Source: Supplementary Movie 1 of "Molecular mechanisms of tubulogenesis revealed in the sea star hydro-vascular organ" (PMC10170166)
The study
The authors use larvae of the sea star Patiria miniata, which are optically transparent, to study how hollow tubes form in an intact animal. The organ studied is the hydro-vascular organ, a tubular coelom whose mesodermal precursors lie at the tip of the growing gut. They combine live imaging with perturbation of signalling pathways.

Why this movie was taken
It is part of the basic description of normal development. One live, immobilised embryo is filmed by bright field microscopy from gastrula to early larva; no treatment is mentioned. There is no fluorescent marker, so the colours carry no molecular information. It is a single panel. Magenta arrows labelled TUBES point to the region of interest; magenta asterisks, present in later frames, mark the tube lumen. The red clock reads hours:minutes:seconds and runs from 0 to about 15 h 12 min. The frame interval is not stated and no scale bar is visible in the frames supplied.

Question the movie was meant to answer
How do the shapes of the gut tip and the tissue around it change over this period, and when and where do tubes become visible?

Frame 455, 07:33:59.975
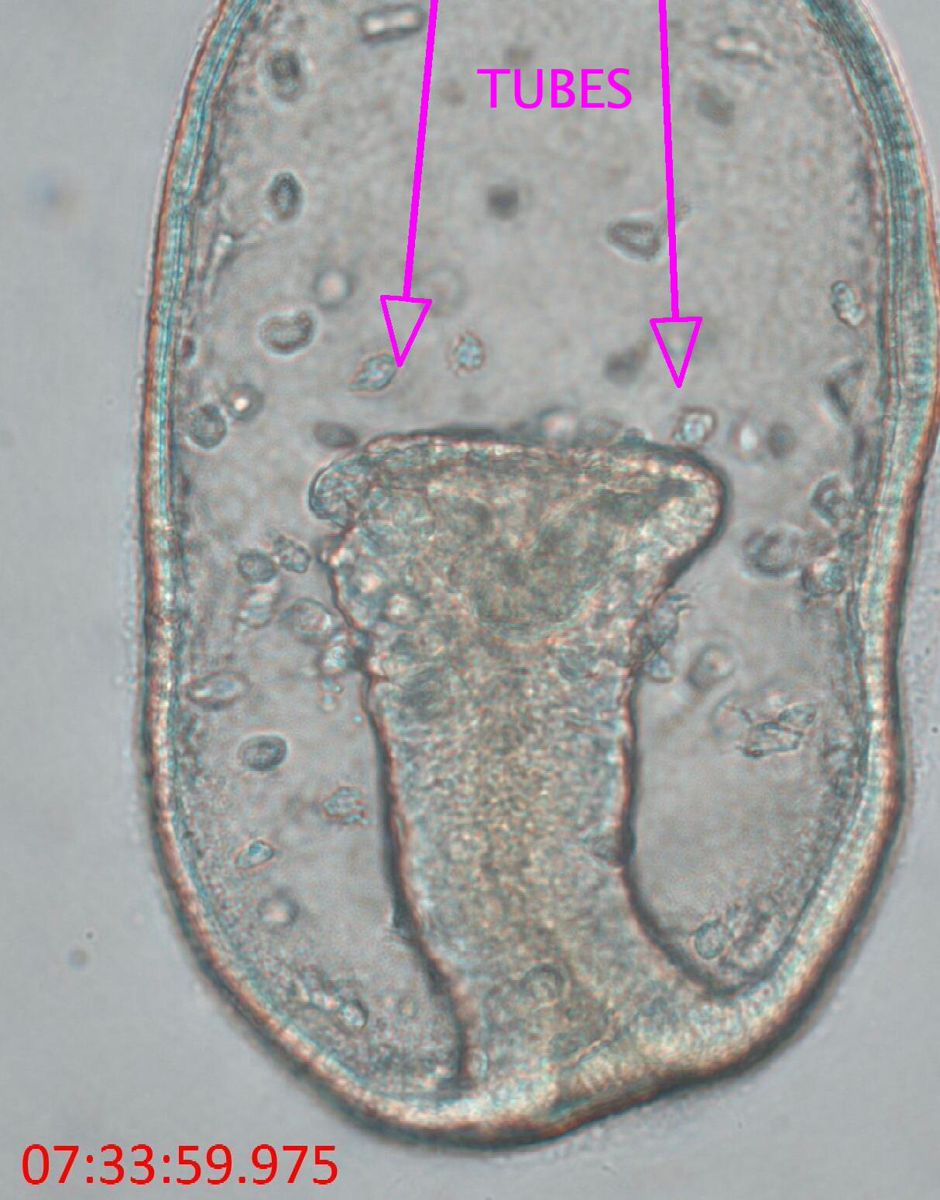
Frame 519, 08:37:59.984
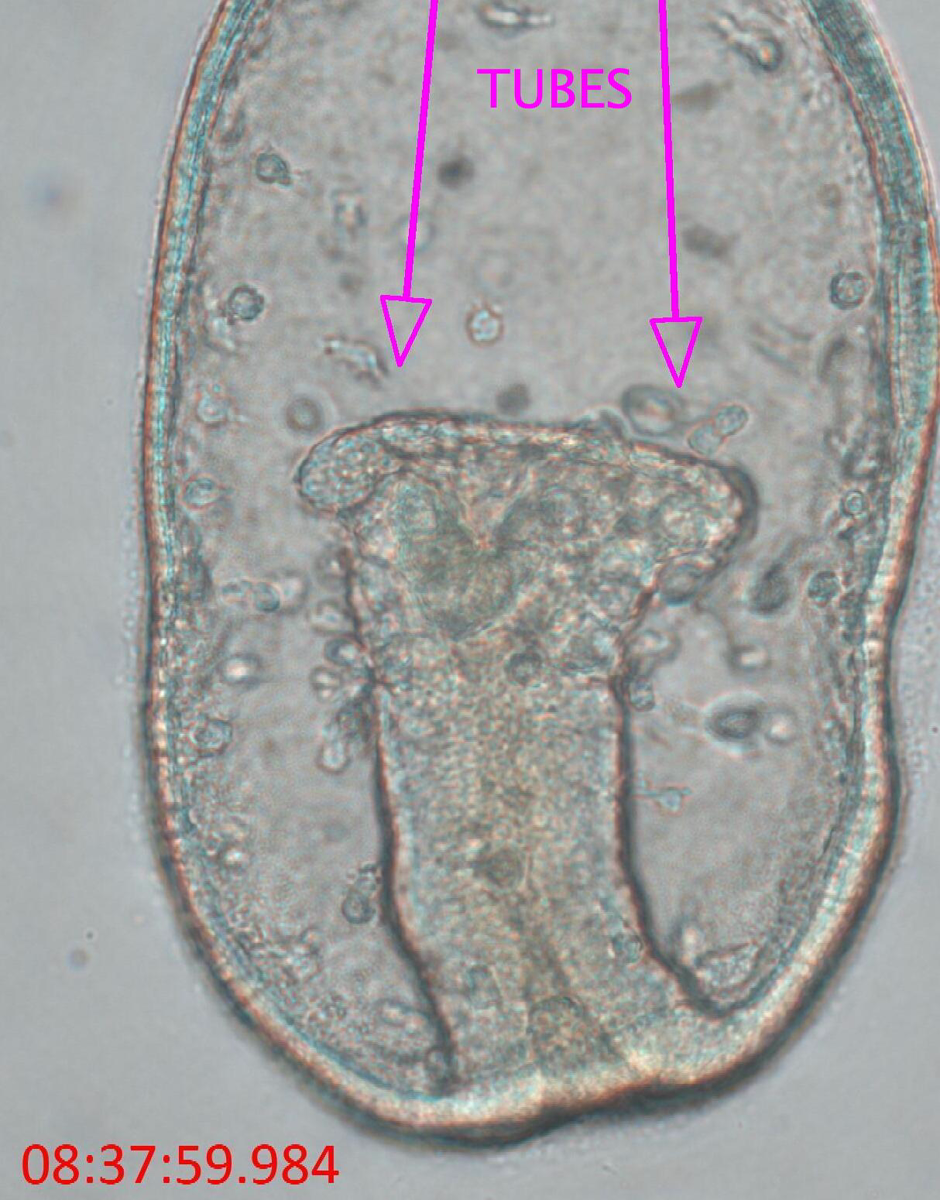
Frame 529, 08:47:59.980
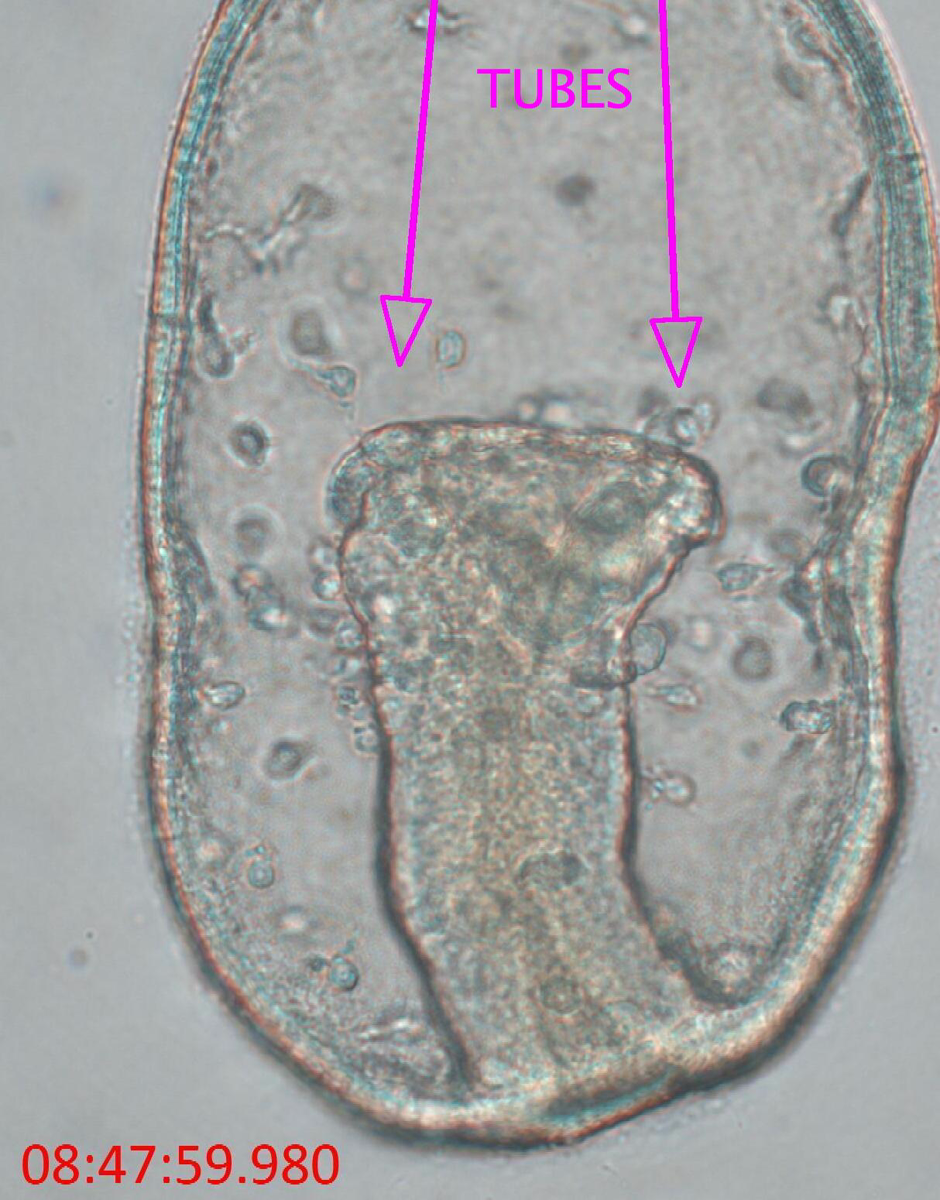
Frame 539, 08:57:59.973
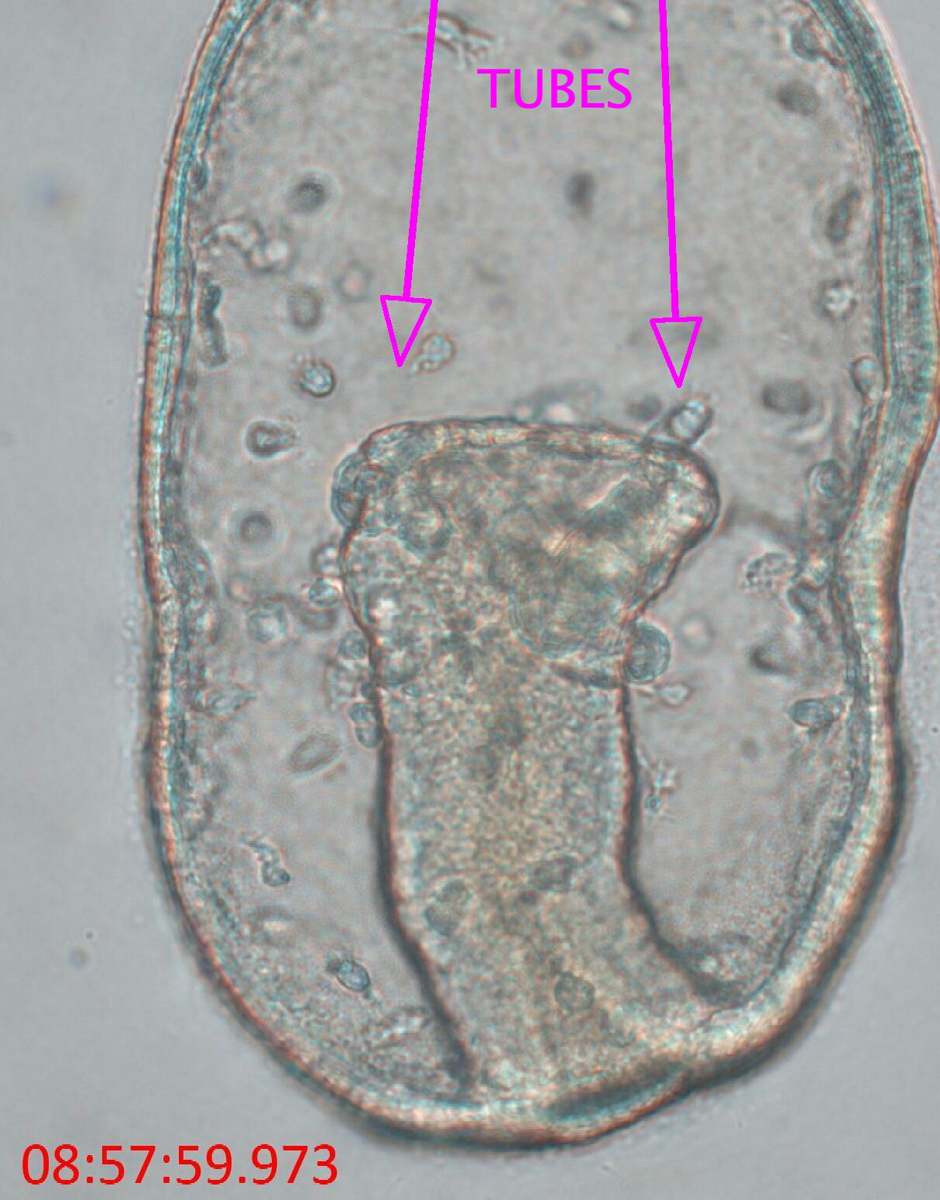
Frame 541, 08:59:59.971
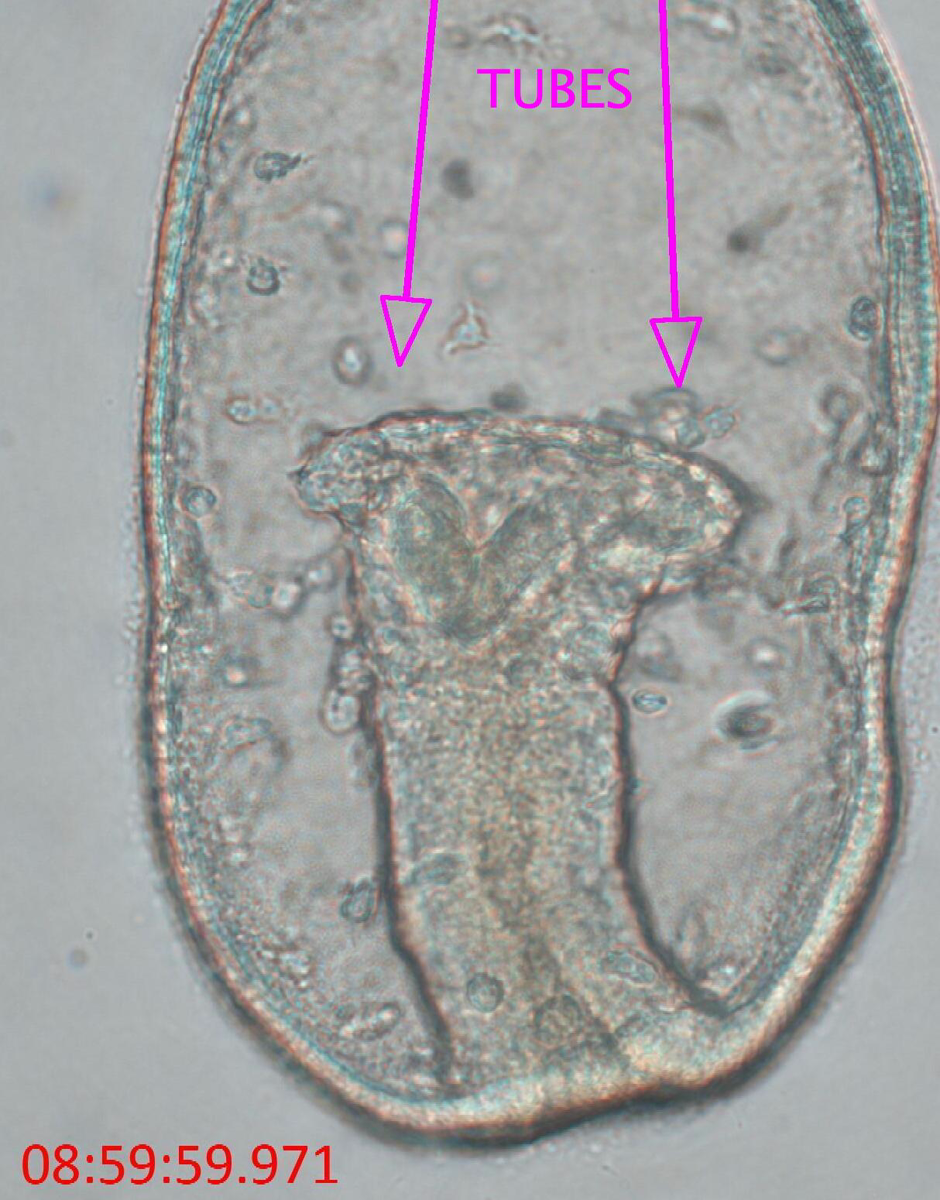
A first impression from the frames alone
Ectoderm and gut curvature suggest the middle of the movie is closer to a side view, so the two 'buds' may not be a pure left-right pair there. Between about 07:20 and 10:50 the frames show the ectodermal dent, a stalk whose base curves toward the same side, and an oblique gut lumen. By 11:44-11:56 the ectoderm is smooth, the stalk is straight and the bulb is cap-like and more symmetric. The dent also looks stronger in narrow-bulb views (07:34, 08:48, 08:58) than in wide views (08:38, 09:00). Inference: the narrow view may lie nearer the dorsoventral plane, and later turns bring the left-right plane into view. Part of the change from unequal buds to paired pouches, and part of the larger bud's backward extension, could then be a change of axis rather than growth. Real straightening of the gut is the main alternative.

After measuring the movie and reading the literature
Sea star embryo rolls, changing how buds look
In this one movie the embryo jumps between viewing angles about twelve times between 6.5 and 11.3 hours, so part of the apparent change from one large bud to a matched pair of pouches is likely to be a change of view, although real growth also takes place.

A gastrula is nearly round in cross-section until the mouth field and the gut bend mark an oral side. From then on its silhouette depends on how it is turned. The first reader suspected that the middle of Movie 1 lies nearer a side view. That cannot be tested directly: there is no 3D volume and no axis marker, and only one embryo. The turning itself can be tested.

In the bulb window, step-to-step correlation drops below 0.5 in 12 clusters, all between 06:32 and 11:14, which covers most of the reader's window. The weaker drops in the stalk and posterior window (8 clusters below 0.6) fall at the same times. Views and kymographs show bulb, notch, mesenchyme and ectoderm changing together and back. In 6 of 6 early wide/narrow pairs the bulb changes by 35-63 px within minutes, the narrow view has the more curved stalk, and the dent lies further forward. Growth does not reverse like that. The left edge stays within 3 px in x, so this is not drift, but y shifts up to 25 px show that the motion includes tilt.

One supporting detail is weak. The dent is deeper in narrow views in 5 of 6 pairs with the best tracer (p=0.058 across frames), and in 2, 4 and 0 of 6 with others.

The most telling event for the pouches happens once. At frame 649 a left bulge wraps the straight stalk. Four minutes later it is nearly gone and the base tilts from 5 to 20 degrees; by 673-675 both return. View alone can therefore decide between 'one dominant bud' and 'a pair' at a single age.

The side view is inferred. In Asterias the foregut bends to an oral depression and the hind gut bends the same way; here dent and base curve share the right side. I put an oblique-to-lateral middle at 0.7. The same paper describes two differently sized pouches, so some inequality may be real. Real change also occurs: stalk angle after 675, and dent depth between 541 and 593, change without jumps.

The paper does not mention turning in the passages and figures examined. Its migration data come from other movies; Movie 8 has no comparable jump in 398 steps, though a maximum projection is less sensitive. The lesson is narrow: do not measure pouch symmetry or growth from Movie 1 between 6.5 and 11.3 h without correcting for orientation. It is a viewing artefact on ordinary anatomy.

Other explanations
1. Real straightening and pouch growth. For: from 675 to 913 the right-wall angle falls from about 3 to -26 deg with no jump cluster, and the dent falls from about 28 to 18 px between 541 and 593 with no jump cluster. Against as sole cause: reversals in 6 of 6 pairs. A slow turn could mimic the smooth parts. As a large contributor 0.75; as sole cause 0.05.
2. Real inequality of the two pouches: A. rubens has two differently sized pouches, and this movie cannot exclude it. Additional contributor 0.3.
3. Tilt or pitch rather than roll about the long axis: the y shifts up to 25 px say some tilt is present. Mixed motion 0.5; pitch alone 0.05, since it does not explain the large sideways notch shift.
4. Refocus or stage drift only: does not explain outline and stalk angle changing together with the left edge fixed in x. 0.03.
5. Spliced or reordered frames: no duplicates and burned-in clock regular in the frames seen. 0.02.
6. Contraction of gut or body wall: would not move notch, mesenchyme and dent position together and return them. 0.04.

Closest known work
Nearest opened: PMC8427176 (Asterias rubens; passages): same anatomy - oesophagus bends to an oral depression, hind gut bends orally, two differently sized pouches. Different: other species, nothing on turning during imaging in the passages read.
PMC10170166 (source; opened): same movie, no turning reported.
PMC3002323 (P. miniata; passages opened): fixed embryos, lateral views with oral side to the right.
PMC10107647 (abstract only, not opened): non-adherent samples are often 3D rotated during imaging; the general problem is known.
Left as new: only that this one movie contains about 12 such jumps and that they change bud appearance - a caution for its use, not biology.

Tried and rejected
Texture segmentation of the bulb merged mesenchyme with gut, so spans were read by eye, unblinded. Rim tracers in checks hopped between ridges; the padded ridge tracer follows the rim in overlays and gives a flat early baseline. The short-chord sagitta reversed the dent sign because the narrow view's upper shoulder lies outside the chord; it is reported above as a contrary result. Template shifts in the bulb were too weak to use. A 3D rotation test could not be run.

